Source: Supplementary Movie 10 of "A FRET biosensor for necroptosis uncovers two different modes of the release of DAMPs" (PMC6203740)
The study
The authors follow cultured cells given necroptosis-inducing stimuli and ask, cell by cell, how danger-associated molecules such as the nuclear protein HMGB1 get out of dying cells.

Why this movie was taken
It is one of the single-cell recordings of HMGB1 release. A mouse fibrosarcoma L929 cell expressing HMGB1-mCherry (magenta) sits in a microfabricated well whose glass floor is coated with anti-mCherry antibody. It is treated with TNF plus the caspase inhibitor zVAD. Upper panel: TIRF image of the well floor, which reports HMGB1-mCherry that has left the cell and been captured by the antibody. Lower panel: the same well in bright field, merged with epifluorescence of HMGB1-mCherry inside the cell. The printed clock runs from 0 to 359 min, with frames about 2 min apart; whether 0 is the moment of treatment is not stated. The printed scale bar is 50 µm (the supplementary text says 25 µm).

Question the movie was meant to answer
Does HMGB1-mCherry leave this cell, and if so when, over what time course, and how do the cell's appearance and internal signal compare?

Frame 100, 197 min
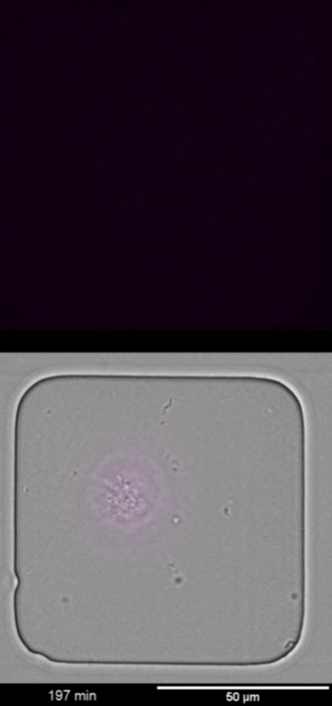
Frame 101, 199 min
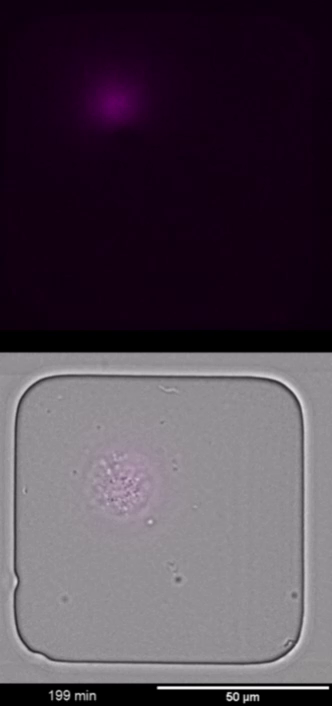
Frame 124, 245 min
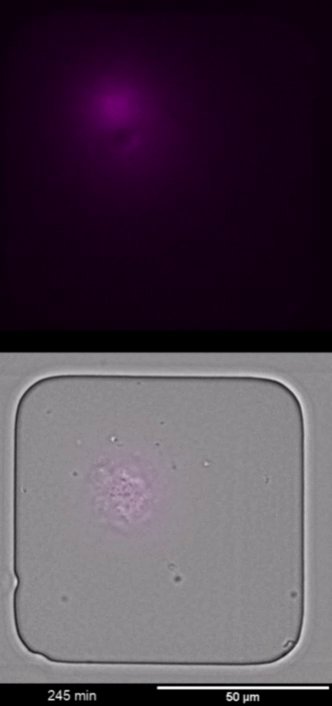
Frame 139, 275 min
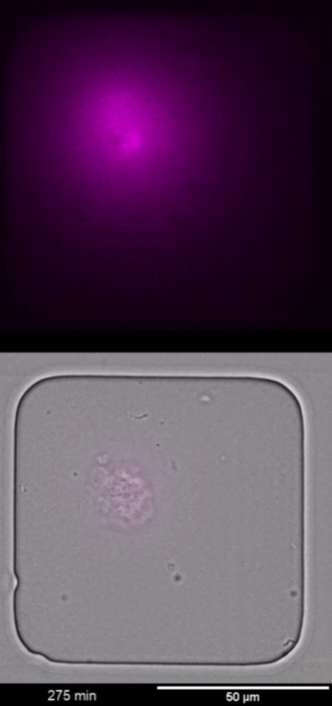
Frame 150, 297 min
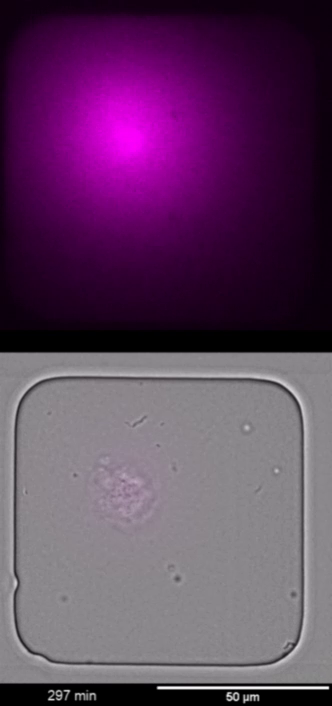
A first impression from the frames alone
Two-stage export: the first breach frees only a small part of an already delocalised HMGB1 pool, then release pauses and accelerates. Seen: the floor goes from blank at 197 min to a sharp local patch at 199 min, barely changes to about 225 min, then brightens faster and faster until about 280-295 min. A single permanent hole draining a mixed pool should release fastest at the start and then decay. The puzzle is greater because the reporter had already blurred out of the nuclei by about 159 min, so a cytosolic pool should have been ready to leave. Inference: the first opening resealed or was plugged, most HMGB1 was trapped in coagulated contents or on chromatin, or a second, larger permeabilisation began around 229 min. If the first opening did reseal, burst and sustained release could be successive stages in one cell rather than exclusive types.

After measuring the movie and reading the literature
Dying cell leaks HMGB1 from two places
In one cell dying by necroptosis, about 4% of the HMGB1 eventually caught on the floor appeared at once in one spot near the cell's edge, and nearly all the rest leaked out from a second place under the cell's middle, slowly at first and then faster.

What is missing comes first. No dye reports this cell's membrane, there is no free-mCherry control, and only one sustained-mode cell was filmed. Resealing cannot be tested here.

Necroptotic cells spill HMGB1 after MLKL damages their membrane. The source paper separates fast 'burst' from slow 'sustained' releasers; this movie is its sustained example. The first reader saw a jump, a pause and an acceleration.

The jump and acceleration are real in this cell (n = 1). About 4% of the final captured signal arrives by 203 min, mostly within one 2-min interval. Release then runs at 3-8% of its later peak until 225 min, and speeds up to a peak at 281-295 min. It is a slow phase, not a pause. Repeated frames, clipping and stage movement do not explain it.

The new point is place. The first deposit is compact. Later deposits are broad and centred about 40 px away. A two-template fit keeps the first spot flat, falling 6-8%, while the second component is present from 201-203 min and grows throughout. Between 203 and 225 min the first spot gains 2.2 grey levels, against 4.6±0.5 at eleven equidistant control points. So no further release is seen at the first place, but bleaching, loss or shading must also act there. The contents lurch towards the spot at the pulse, and cell fluorescence stays until about 285 min.

I favour a local lesion or blister that gives one pulse, with a separate leak that widens. Because the body leaks from the start, this cell was not resealed as a whole. Repair of the first outlet, a burst pinched-off bleb, or one moving hole with slowly freed contents all remain open.

Much is already printed. Fig. 9d appears to show this cell, and Fig. 9g shows a step and slow rise. Supplementary Fig. 8 shows, by eye, step-shelf-rise in 3 of 29 control and 0 of 26 Chmp4b-knockdown cells; those numbers are too small to tie the shelf to Chmp4b. The authors discuss duration, fit one logistic, and suggest repair by CHMP4B. Fig. 8's two-step release is nucleus to cytosol to outside. I found no mention of two phases outside or two places there, in the authors' commentary or in searches. Of two other capture-floor movies, neither shows the slow phase; Movie 9 has brief early spots but no delay.

Verdict: jump and acceleration confirmed, pause narrowed, two places supported in one cell, resealing untested. Next: fit the authors' traces with two components and map each deposit.

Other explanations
1. True resealing of the first hole (for example by ESCRT-III), then a second rupture. About 25%, included within the best explanation as its strong form. For: Chmp4b knockdown removes sustained cells (Fig. 10b). Against: a leak from the body continues throughout, and no dye was present.
2. A bleb already cut off from the cell bursts, with no hole in the body to seal. About 25%, also within it. For: compact single pulse; the contents lurch that way. Against: no separate bleb is resolved at the spot beforehand.
3. One hole stays open while HMGB1 is slowly freed from chromatin or coagulated contents. About 20%. For: cell signal persists to about 285 min; the leak never stops; the lurch and return of the cell could move one hole from site 1 to site 2. Against: a simple draining pool would slow, not speed up for an hour, so unbinding would itself have to accelerate.
4. Geometry alone: after the lurch the hole faces away from the floor or contact with the floor screens it. About 10%. For: the cell drifts back after 199 min and a dark contact notch is seen under it. Against: protein from an unslowed leak should still reach the wider floor.
5. Display scaling, clipping or direct TIRF of the cell. About 2%. Against: spot stays after the cell drifts back; no clipping in this period; same sequence in Fig. 9d.

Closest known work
Nearest: PMC6203740 (source, opened). Same cell images and similar curves; sustained mode and its loss with Chmp4b knockdown are already reported. Left as new: separating this cell's release into an early local pulse and a later leak from another place.
PMC6551708 (opened at passages): authors' commentary; two modes and MLKL-repair balance; nothing on phases or places.
PMC9722793 (opened at passages): SMART mice; no such HMGB1 kinetics in the passages read.
PMC9622947 (opened at passages): review; ESCRT-III acts at broken-membrane bubbles and delays MLKL permeabilisation; no protein-release kinetics in the passages read. The primary paper I tried was not available.
PMC10657445 (opened at passages): NINJ1 not required for permeabilisation in necroptosis in the cells tested there.
PMC9194532 (abstract only): HMGB1 release at 6 and 24 h in infected populations; different scale.

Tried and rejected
Complete pause: rejected; the central component grows throughout. Onset of a second opening near 229 min: rejected as an onset; it is only where the leak clearly speeds up. Saturation of the first spot, clipping, repeated frames, stage jump: rejected. My first report used one mirror point as control; eleven control points show site 1 gaining less than its surroundings, which fits no further release there but also some local loss or shading. Fig. 9g as this cell: not established. Locating the 203-215 min increments by smoothed peak: too noisy. Texture tracking of the cell: too noisy. Panel registration from the faint nuclear TIRF was uncertain by about 15 px, so 'near the edge' and 'under the middle' are approximate; the distance between the two places does not depend on it.

